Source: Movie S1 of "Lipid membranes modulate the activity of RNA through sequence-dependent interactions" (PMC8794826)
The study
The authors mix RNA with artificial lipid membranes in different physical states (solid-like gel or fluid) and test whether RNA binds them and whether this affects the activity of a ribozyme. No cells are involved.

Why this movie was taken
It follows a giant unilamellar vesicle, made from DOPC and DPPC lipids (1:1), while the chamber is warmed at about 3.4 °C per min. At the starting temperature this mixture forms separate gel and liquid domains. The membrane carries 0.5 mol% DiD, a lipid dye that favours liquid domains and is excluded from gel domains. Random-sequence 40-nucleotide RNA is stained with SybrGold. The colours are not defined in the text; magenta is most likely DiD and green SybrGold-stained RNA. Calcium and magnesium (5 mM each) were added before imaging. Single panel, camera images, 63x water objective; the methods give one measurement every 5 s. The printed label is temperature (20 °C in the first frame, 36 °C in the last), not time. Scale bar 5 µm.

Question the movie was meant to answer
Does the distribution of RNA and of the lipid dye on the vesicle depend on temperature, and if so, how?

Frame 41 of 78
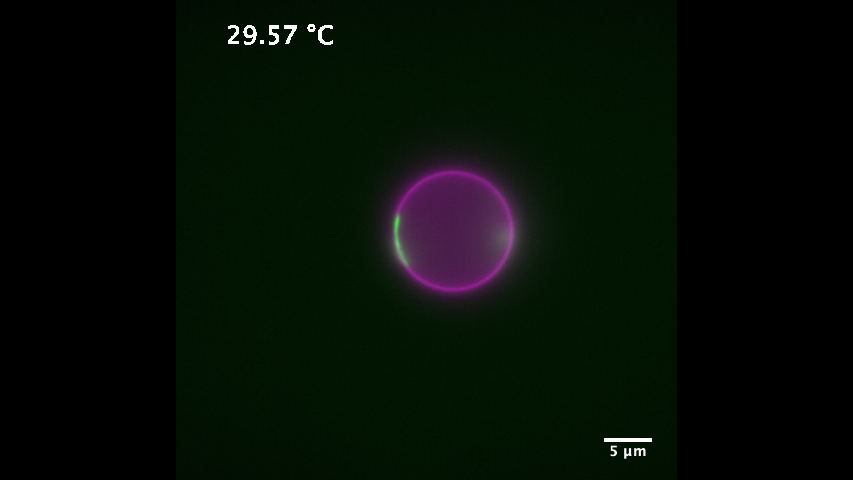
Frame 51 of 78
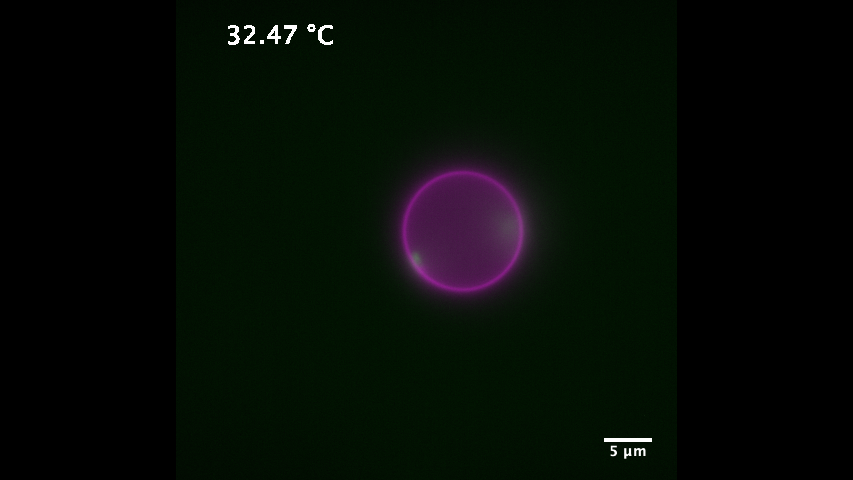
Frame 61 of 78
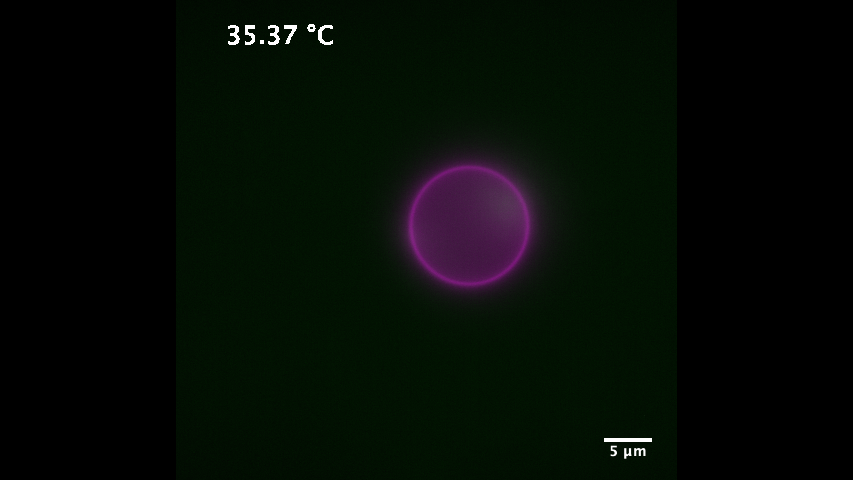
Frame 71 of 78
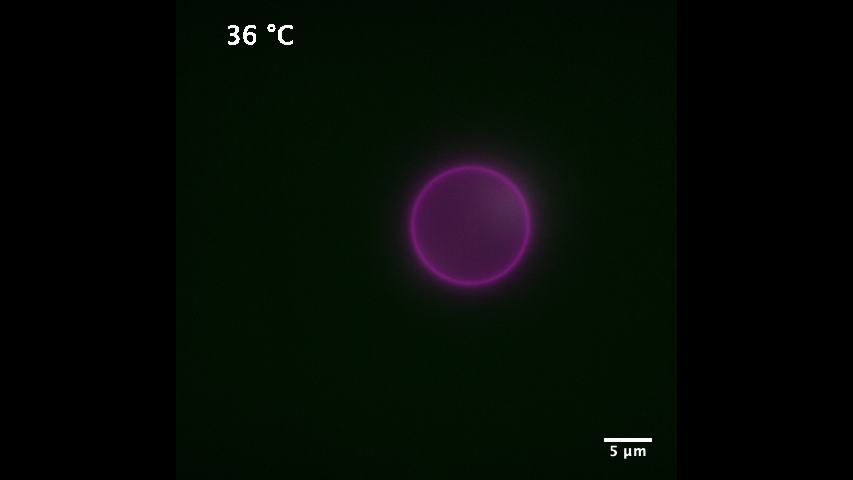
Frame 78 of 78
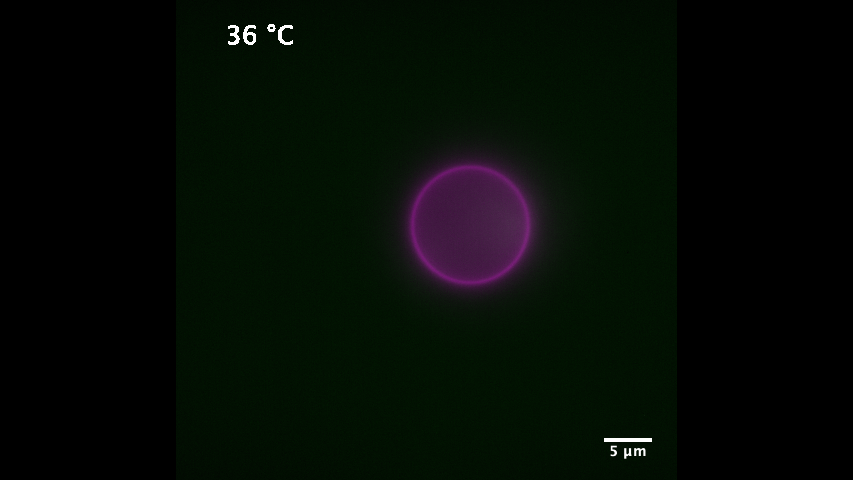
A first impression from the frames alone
A compact remnant rich in both RNA and DiD outlives the extended gel. Seen: after the arc collapses, a short segment returns to focus at about 33-34 °C with strong SybrGold and with DiD more than twice the rim level (notes). It wanders along the rim, and RNA and DiD peaks are slightly offset along it. All earlier RNA-bearing membrane was DiD-poor, so the rule linking RNA to dye-excluding gel is reversed here. Inference, competing: (a) a fold, bud or multilayer held by RNA and divalent ions; (b) membrane area freed by melting and gathered where RNA crosslinks it; (c) DiD, a cationic carbocyanine, drawn electrostatically to polyanionic RNA once its membrane is fluid; (d) a pre-existing lipid clump rotating into focus. The notes report a similar structure at the start of the companion cooling movie. Its fading overlaps a small shift of the vesicle in the field, so focus change may explain its loss.

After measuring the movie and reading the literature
RNA-and-dye-rich patches outlast gel on one vesicle
On the one vesicle filmed, warming melted the solid domains that carried RNA, but some RNA stayed for a while in small patches that were now rich, not poor, in the dye of liquid membrane, possibly because extra membrane is folded or stacked there.

First, the limits. This is one vesicle, seen in two movies, and no RNA-free or ion-free heating movie exists, so what RNA does here is untested.

The observation stands. As the vesicle is warmed, the RNA-covered gel arc on its left flank shrinks and is gone by about 32 °C. At 32.8-33.9 °C (frames 52-56) a patch about 3 um long is in focus there, with RNA 3.3-4.7 times and liquid-phase dye 1.7-2.2 times the rim. It weakens through frame 60 while the vesicle shifts 0.7 um, so dissolution and loss of focus cannot be told apart.

Two details need correcting. The offset between RNA and dye along the rim is mostly not structural. The channels were exposed in turn, and the offset follows the patch's next step in both movies (r about 0.92 and 0.94, p about 0.01, seven frames each). The main movie's slope (1.0) is larger than a half-frame lag predicts, and one frame overshoots, so a small true offset is not ruled out. Nor is the patch a sudden exception: a dye-bright spot is inside the RNA arc at 29 °C, and a blurred RNA-rich site on the right goes from dye-poor (0.83-0.93 of reference) at 20 °C to 1.14-1.18 at 36 °C. That rise is modest and early values are lowered by nearby gel. Bleed-through is excluded, since RNA arcs at 20 °C are dye minima.

The cooling movie begins at 36 °C with a similar double-positive patch for eight frames; gel that forms later is dye-poor again.

I infer extra membrane, folded or stacked, held by RNA and divalent ions, which turns dye-bright when its lipid melts (about 0.5). About a third of the rim melts without the radius growing, so area must be stored somewhere, but radius also fell on cooling and is weak evidence. The main rival is a clump present from the start whose gel state or blur hid it (about 0.33); attraction of the cationic dye to RNA is less likely and untested.

The paper does not mention the patches; the 36 °C panel of Fig. 2B shows a moment with none in focus. The nearest paper opened shows DNA turning patchy and then detaching as gel vesicles melt; bilayer-sandwiched nucleic acid and RNA at bends are also known. What remains new, within a limited open-access search, is the liquid-phase dye becoming enriched at the remaining RNA. It is a new case of a known kind that, for this vesicle, qualifies the statement that binding is abolished.

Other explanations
(1) Lipid clump, multilamellar defect or adhering small vesicle present from the start and rotating into focus: about 0.33. For: the right-hand site is already RNA-bright at 20 °C (G/ref 1.87); the vesicle rotates; RNA aggregates small gel vesicles in this paper. Against: no DiD-rich clump detected at 20 °C; but a gel clump would exclude DiD and blur from gel could mask a small fluid one, so it is not excluded.
(2) Cationic DiD drawn to RNA on a single fluid bilayer: about 0.10. For: charges fit. Against: fluid PC binds little RNA or DNA; twofold enrichment of a 0.5 mol% dye needs strong binding. Untested without a neutral probe.
(3) Optics, bleed-through or two separate objects: about 0.07. Bleed-through contradicted by opposite contrast at 20 °C. Two objects disfavoured by the timing test in both movies; the excess slope in the main movie and frame 55 leave a small residue unexplained.

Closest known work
Nearest: PMC8154537 (opened; passages): DNA bridged by Mg to gel DPPC GUVs becomes patchy on heating past Tm, then detaches gradually and reversibly. Same: divalent bridging, patches during melting. Left as new: the liquid-phase dye becoming enriched at the remaining nucleic acid patch, with RNA, in a gel/liquid vesicle.
PMC3614652 (opened; passages): Mg-mediated nucleic acid-PC adhesion, aggregation and fusion into multilamellar structures with nucleic acid between bilayers. Same: the mechanism proposed. Differs: bulk liposomes, no single-vesicle heating.
PMC12113313 (opened; passages): review; RNA on fluid membranes follows membrane fluorescence and concentrates at bends and constrictions. Differs: selected RNA9:RNA10, not a gel-melting remnant.
PMC11358708, PMC6906453 (not opened, search entries only): solid domains and bending; vesicle fission on melting; no RNA in the openings seen.

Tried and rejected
Two segregated objects: disfavoured by the timing test in both movies, with the residue noted. The same relation is weaker for the gel arcs in frames 2-46 (r 0.58). SybrGold bleed: rejected. Fixed right-side illumination gradient: unlikely, the ratio there is 0.91 early in main and 1.04 in sm02 at 30 °C. Against a strong right-hand site: relative to the 90th percentile of the same annulus it reaches only 1.01-1.06, though that reference partly contains the blur itself. DiD-rich clump at 20 °C: looked for, not found, not excluded. Conservation of total RNA signal to tell loss from defocus: inconclusive, background and focus drift. Constant radius: weak, focus-sensitive. First integration script failed, replaced. Gel nucleating at the remnant on cooling: not claimed.

